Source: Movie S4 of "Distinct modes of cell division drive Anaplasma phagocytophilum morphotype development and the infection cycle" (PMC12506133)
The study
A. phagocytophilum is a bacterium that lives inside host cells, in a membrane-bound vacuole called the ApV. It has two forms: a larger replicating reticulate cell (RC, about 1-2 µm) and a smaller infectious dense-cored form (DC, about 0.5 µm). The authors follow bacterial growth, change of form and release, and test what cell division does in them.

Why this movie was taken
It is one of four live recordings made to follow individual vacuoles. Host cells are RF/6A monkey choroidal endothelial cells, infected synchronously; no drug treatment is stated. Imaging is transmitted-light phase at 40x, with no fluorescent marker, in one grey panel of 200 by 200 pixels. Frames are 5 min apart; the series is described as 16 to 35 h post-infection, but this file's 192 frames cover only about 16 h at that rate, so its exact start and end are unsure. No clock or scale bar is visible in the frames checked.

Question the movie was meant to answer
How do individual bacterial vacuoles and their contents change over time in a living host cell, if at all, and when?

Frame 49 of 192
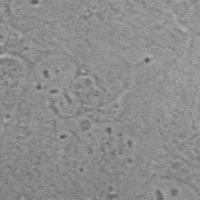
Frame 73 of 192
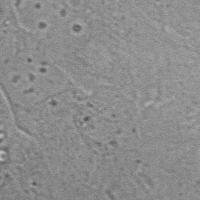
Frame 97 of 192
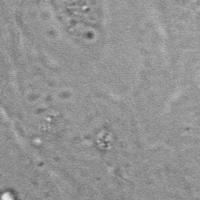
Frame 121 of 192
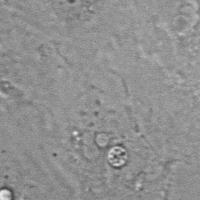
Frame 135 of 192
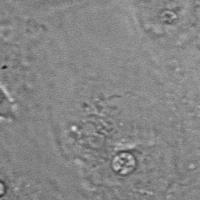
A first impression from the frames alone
Several vacuoles switch from an optically smooth to a granular interior, at least once without widening. Frames: the disc is even grey in 49-55 and grainy by 61. A second is smooth in 115-121, then grainy in 126-131 at nearly the same width. A third is pale in 126-137 and grainy by 148. A repeated switch without enlargement is hard to explain by bacterial number alone. Inference: tightly packed or index-matched bacteria may become dense, separate or mobile, as might happen in RC-to-DC conversion or a change in lumenal fluid. The large vacuole keeps growing afterwards, which argues against grains simply marking the end of replication.

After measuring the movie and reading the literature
Smooth bacterial vacuoles turn grainy at constant width
Small smooth bacterial compartments in a living cell turn grainy at their own times without widening; the authors read this as the bacteria becoming infectious, but their own drug-treated cells show that graininess alone does not prove it.

The test that would settle the meaning of this change, a marker of the infectious form in the same living vacuole, cannot be run on these movies. The nearest published check counts against the simple reading, so I put it first. In Figure 7C, imaged live with a DNA dye, a 16-hour vacuole, when the paper says bacteria are reticulate cells, is already grainy. So are vacuoles treated with ciprofloxacin and chloramphenicol, treatments in which the dense-cored marker is absent. These are single examples at another magnification, but grain is not specific to dense-cored bacteria.

The observation itself holds. All 3 of 3 discs named by the first reader go from smooth to grainy: normalised texture 1.08 to 3.12, 1.51 to 2.88 and 1.30 to 2.34. Averaged radial profiles show no widening beyond half a pixel in 4 of 4 discs, including one in Movie S2. Speed differs: disc B steps at frames 123-124, while disc A is better fitted by a 70-minute ramp. Disc C cannot be timed, because B breaks up at 133-135 and scatters grains over it.

Whole-frame focus does not explain B, since C beside it stays smooth in the same frames, and sharpness-matched frames still differ. Vertical movement of a single disc is untested and remains a rival.

The switch repeats clearly in 1 of 3 other movies (S2), briefly in S3, and lacks a resolvable smooth stage in S1.

Seen: vacuole contents become resolvable as separate bodies at fixed width, at different times in one cell. Inferred: conversion from reticulate to dense-cored form, about 60% likely. Electron micrographs support it, showing packed pale bacteria beside vacuoles of separated dark ones, though reticulate cells can also lie loosely. Discs darken at the switch in this movie, but the darkening is partly transient, confounded in C and reversed in Movie S1. Separation of bacteria or a lumen change without conversion is the main rival.

The finding is in the source paper. Figure 3D marks these same discs as reticulate then dense-cored, and the text describes asynchronous conversion. What I add is the constant width, the mixed speed, and the tension between Figures 3 and 7C. Separately, Figure 3D's upper arrowhead moves from B to C after B broke up; disc A still supports long retention.

The finding is therefore ordinary as an event. Its remaining interest is a caution: phase texture alone should not date conversion.

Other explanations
1. Contents separating, or lumen fluid changing optical match, without DC conversion: about 0.25. For: grain without the DC marker in the CIP and CAM treatments and in a 16 hpi vacuole. Against: no widening in 4 of 4 discs argues against added fluid, and initial darkening does not suggest dilution. It may also accompany conversion.
2. Vertical movement of individual discs into focus: about 0.1. For: frames after the switch are slightly sharper, soft frames hide grain in A, B's rim contrast strengthens, and Fig. 7C shows grain where optics are better. Against: B switches while C does not, and grain persists.
3. More bacteria by division alone: about 0.05. Fig. 7D shows more bacteria per ApV at 26 than at 16 hpi, so growth does occur; constant width and B's step argue against it as the sole cause, while A's 70-min ramp is less decisive.
4. Onset of mobility: untestable. Grainy discs are nearly uncorrelated between frames (0.55-0.58, null 0.47-0.49; fixed objects 0.80-0.88), but smooth discs have no internal landmarks.
5. Overlay of B's grains: applies to C at 133-143 only.

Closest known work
PMC12506133 (source; opened at passages and figures): same event in the same discs, read as RC-to-DC conversion. Left as new: constant width in 4 of 4 discs, step in 1 of 2, and the observation that its own Fig. 7C shows grain in RC-stage and DC-blocked vacuoles.
PMC9765717 (opened at passages): same group, RF/6A, live DIC and fluorescence of ApVs, says RC-to-DC transition precedes release; no texture switch seen there.
PMC7567582 (opened at passages): Chlamydia single inclusions followed by live DIC plus promoter reporters; conversion read from reporters, not texture.
PMC13293403 (opened at passages): A. phagocytophilum release and actin; no texture switch seen there.
Other hits not opened.

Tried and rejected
- 'All switches are abrupt': withdrawn; A fits a 70-min ramp.
- Widening of 8-10% from the per-frame fit: not clearly supported by averaged profiles.
- Darkening as firm evidence of dense contents: weakened; partly transient, C confounded, Movie S1 opposite.
- Texture as a DC-specific sign: weakened by Fig. 7C.
- Whole-frame focus: rejected for B.
- Timing C, the smooth stage in Movie S1, and onset of mobility: not measurable.

